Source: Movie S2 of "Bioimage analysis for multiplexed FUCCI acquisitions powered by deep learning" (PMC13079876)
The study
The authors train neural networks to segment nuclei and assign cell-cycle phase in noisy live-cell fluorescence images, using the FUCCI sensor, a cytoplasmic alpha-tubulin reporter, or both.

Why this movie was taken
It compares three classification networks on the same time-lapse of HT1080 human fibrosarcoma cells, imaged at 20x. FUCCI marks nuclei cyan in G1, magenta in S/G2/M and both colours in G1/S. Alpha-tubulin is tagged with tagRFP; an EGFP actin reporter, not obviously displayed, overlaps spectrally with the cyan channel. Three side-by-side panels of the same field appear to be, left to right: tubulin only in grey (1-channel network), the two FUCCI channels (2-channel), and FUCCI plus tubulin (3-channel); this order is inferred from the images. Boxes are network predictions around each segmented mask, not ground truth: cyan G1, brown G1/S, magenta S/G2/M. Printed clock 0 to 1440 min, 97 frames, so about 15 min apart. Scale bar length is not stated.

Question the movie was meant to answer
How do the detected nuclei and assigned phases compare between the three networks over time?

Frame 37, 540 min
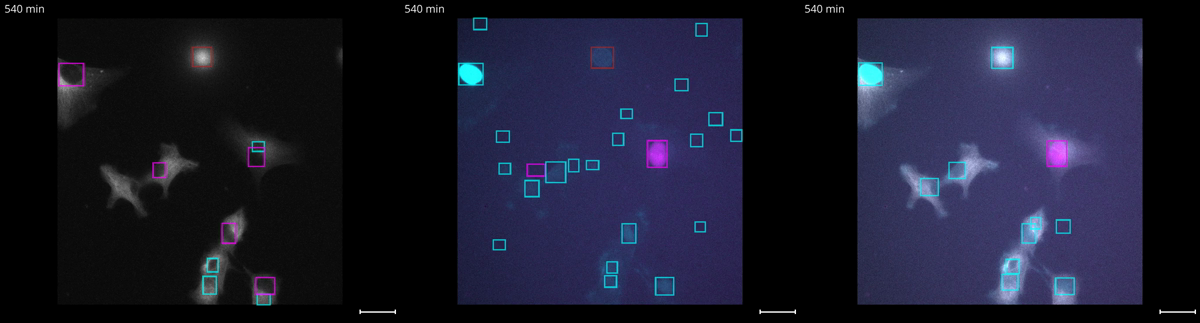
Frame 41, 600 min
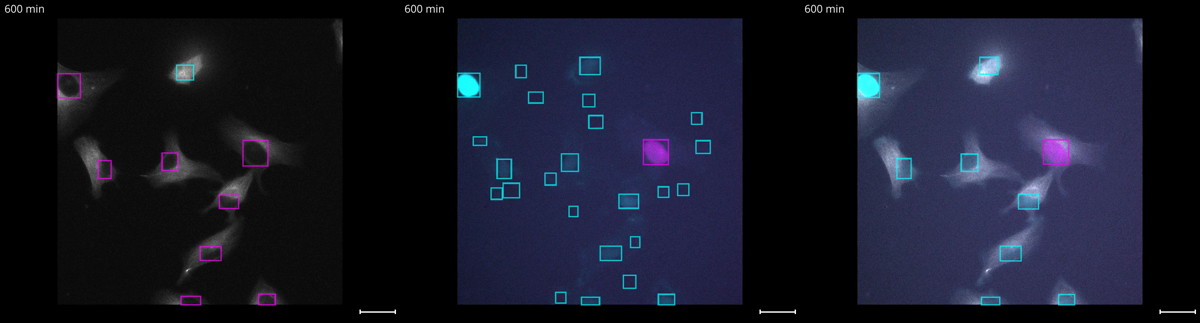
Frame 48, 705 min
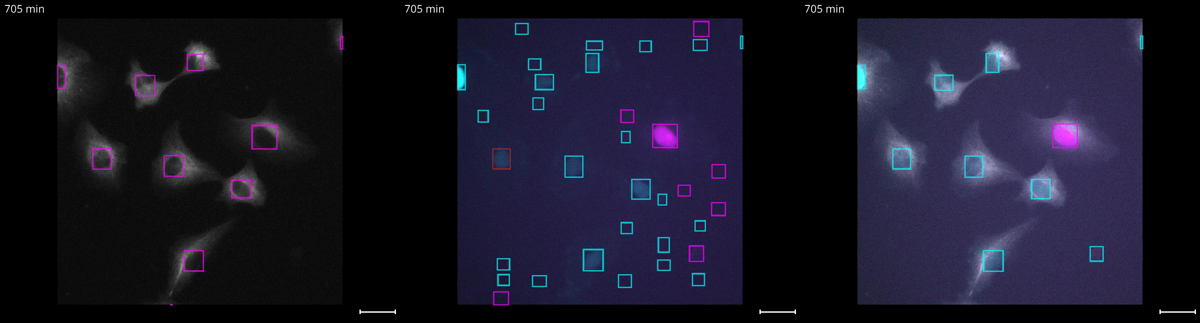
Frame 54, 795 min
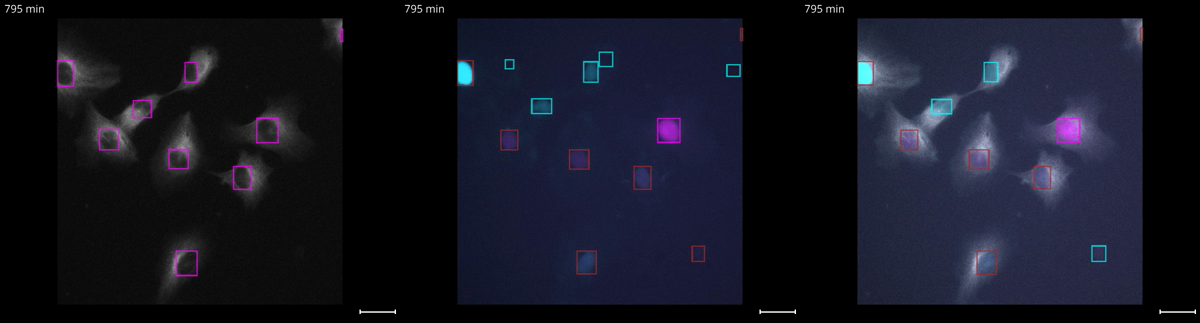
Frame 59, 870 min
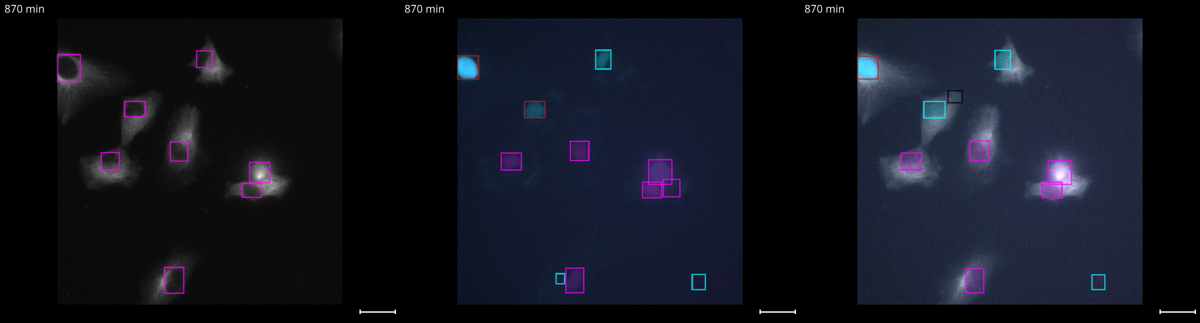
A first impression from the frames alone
Background steps coincide with changes in reporter-positive nuclei, suggesting content-dependent scaling. Seen: S/G2/M-channel background and the central nucleus brighten together at 540 min, the same frame in which the rounded upper cell loses its Geminin reporter and leaves the central cell as the only strong S/G2/M nucleus. That background stays high while the central cell is nearly alone, then falls around 720-855 min as several daughters gain reporter. G1-channel background also rises around 300-360 min as the central nucleus loses G1 reporter, and again after about 1005 min as the spread cell loses hers. Inference: per-frame percentile scaling of the display, perhaps also of the network input, could do this. The burst of FUCCI-only boxes in empty space would then be triggered by the cell-cycle makeup of the field. Statements that a nucleus brightened, dipped or climbed would be less secure. The match is imperfect, for example when the spread cell is partly cropped or after the central cell's reporter loss at 885 min, so lamp, exposure or medium changes remain possible.

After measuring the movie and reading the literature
Movie brightness steps come from per-frame rescaling
In this one cell-cycle movie, sudden brightening of the background and of a nucleus is best explained by each frame being rescaled to roughly its own brightest one per cent of pixels, so when a dividing cell loses its marker everything else appears to brighten; a burst of false detections starts in the same frame, though its cause is untested.

The decisive tests, raw images and a rerun of the network at fixed scaling, could not be done here. What follows rests on one compressed movie of 97 frames.

At 540 min a cell finishing mitosis loses its S/G2/M reporter. In the same 15-min step the magenta background of the field rises from 25 to 41 grey levels and a neighbouring nucleus seems to flare. That flare is unlikely to be biology: net nuclear signal rises 1.65-fold and empty background 1.62-fold. Over frames 31-54, all 10 background changes above 5% were matched in sign by this nucleus. The match is not perfect: at three smaller rises the nucleus gained about twice as much as the background.

The background follows how much reporter is in view. All three named rises, one magenta and two cyan, accompany a loss of positive area. Because that area was measured relative to background, I repeated it in Movie S3, a separate rendering of part of the recording. The relation held (Spearman -0.90 magenta, -0.77 cyan).

The strongest evidence is a fingerprint of rescaling. The displayed 99th percentile is nearly constant in magenta (CV 0.09) while background varies (CV 0.39); cyan does this near 99.3% (0.12 against 0.33). No shifted (0 of 96) or phase-randomised (0 of 5000) background series did as well in either channel. This also explains why the central cell's own reporter loss at 885 min caused no step: positive pixels still filled 2.9% of the field. S3's flat background agrees, but only partly tests it, because the Methods describe background correction. S4 shows no such fingerprint, and S1 could not be decoded.

The false nuclei are the consequence that matters. In cell-free space the FUCCI-only network draws no counted boxes at frames 22-36, 11 at frame 37, and 9.4 on average to frame 52; they dwindle thereafter. The 3-channel network is almost unaffected. The paper attributes 2-channel errors in Movie S1 to bleed-through; position and timing here favour amplified noise. That cause is inferred. Box number follows background only loosely (R2 0.55), and frames 1-21 had a few boxes at background levels similar to frames 22-36, which had none.

NuSeT already described how whole-image normalisation distorts brightness when cell density varies. I therefore class this as an artefact of a known kind. Readers should not interpret brightening or dips of nuclei in Movie S2.

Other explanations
1. Lamp, exposure or camera-gain change in magenta. For: would scale nucleus and background together. Against: flat 99th percentile (0/5000), coincidence with one cell's reporter loss, steady tubulin, flat S3 background. S3 is only a partial test because such data are background-corrected. About 4%.
2. Medium change, autofluorescence or stray light. Against: added light would not raise net nuclear signal (10 of 10 changes). A small slow raw drift under the scaling is not excluded. About 2% as main cause.
3. The central nucleus really jumps at 540 min. Against: its ratio to background changes 2% in that frame. The slow rise of the ratio from 3.7 to about 7 by 780 min may be real accumulation. S3 cuts this nucleus at its edge, so no independent test.
4. False boxes are spectral bleed-through, as the paper says of Movie S1. For: some lie on cell edges and debris. Against: from frame 37 many lie in cell-free space and start with the global step. About 15-20% for the empty-space burst.
5. Only the display was rescaled and the burst has another trigger. Not excluded, about 15-20%: box number follows background loosely (R2 0.55) and fell to 4 at frame 38 with background still 39. Boxes were also absent at frames 22-36, when magenta background was still 21-27, similar to frames 1-21, which had some.

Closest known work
Nearest opened: PMC7515182 (NuSeT, passages). It states that whole-image normalisation 'introduces brightness differences in images with sub-regions of varying cell densities' and that foreground normalisation reduced false positives. Same: content-dependent scaling distorts nuclear signal and detection. What is left: the trigger here is reporter loss in one dividing cell, in one FUCCI time-lapse, visible as a step. PMC5472168 (BaSiC, abstract only) corrects temporal background drift; it is not about a normalisation artefact. PMC13079876 (source, read): mentions both frame-wise normalisation and 2-channel false detections without linking them. Searches 23-25, 28, 29, 31, 32 returned no FUCCI report of the link.

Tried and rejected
A 99.8th-percentile display limit: rejected, CV 0.36 in magenta. Modelled full-resolution noise: the flattest percentile stayed 99 (magenta) and, for most noise levels, 99.3 (cyan). S3 as pixel-by-pixel fixed-gain reference: registered (mean correlation 0.85), but too few usable magenta nuclei at frames 43-49 and overall correlation with background only 0.18 and 0.25, against the claim or uninformative. Central nucleus at S3's edge: moves in and out of the crop, no test. Raw noise/background correlation in magenta was -0.37, because compression mixes channels. S2 positive area alone: partly circular, so repeated in S3.

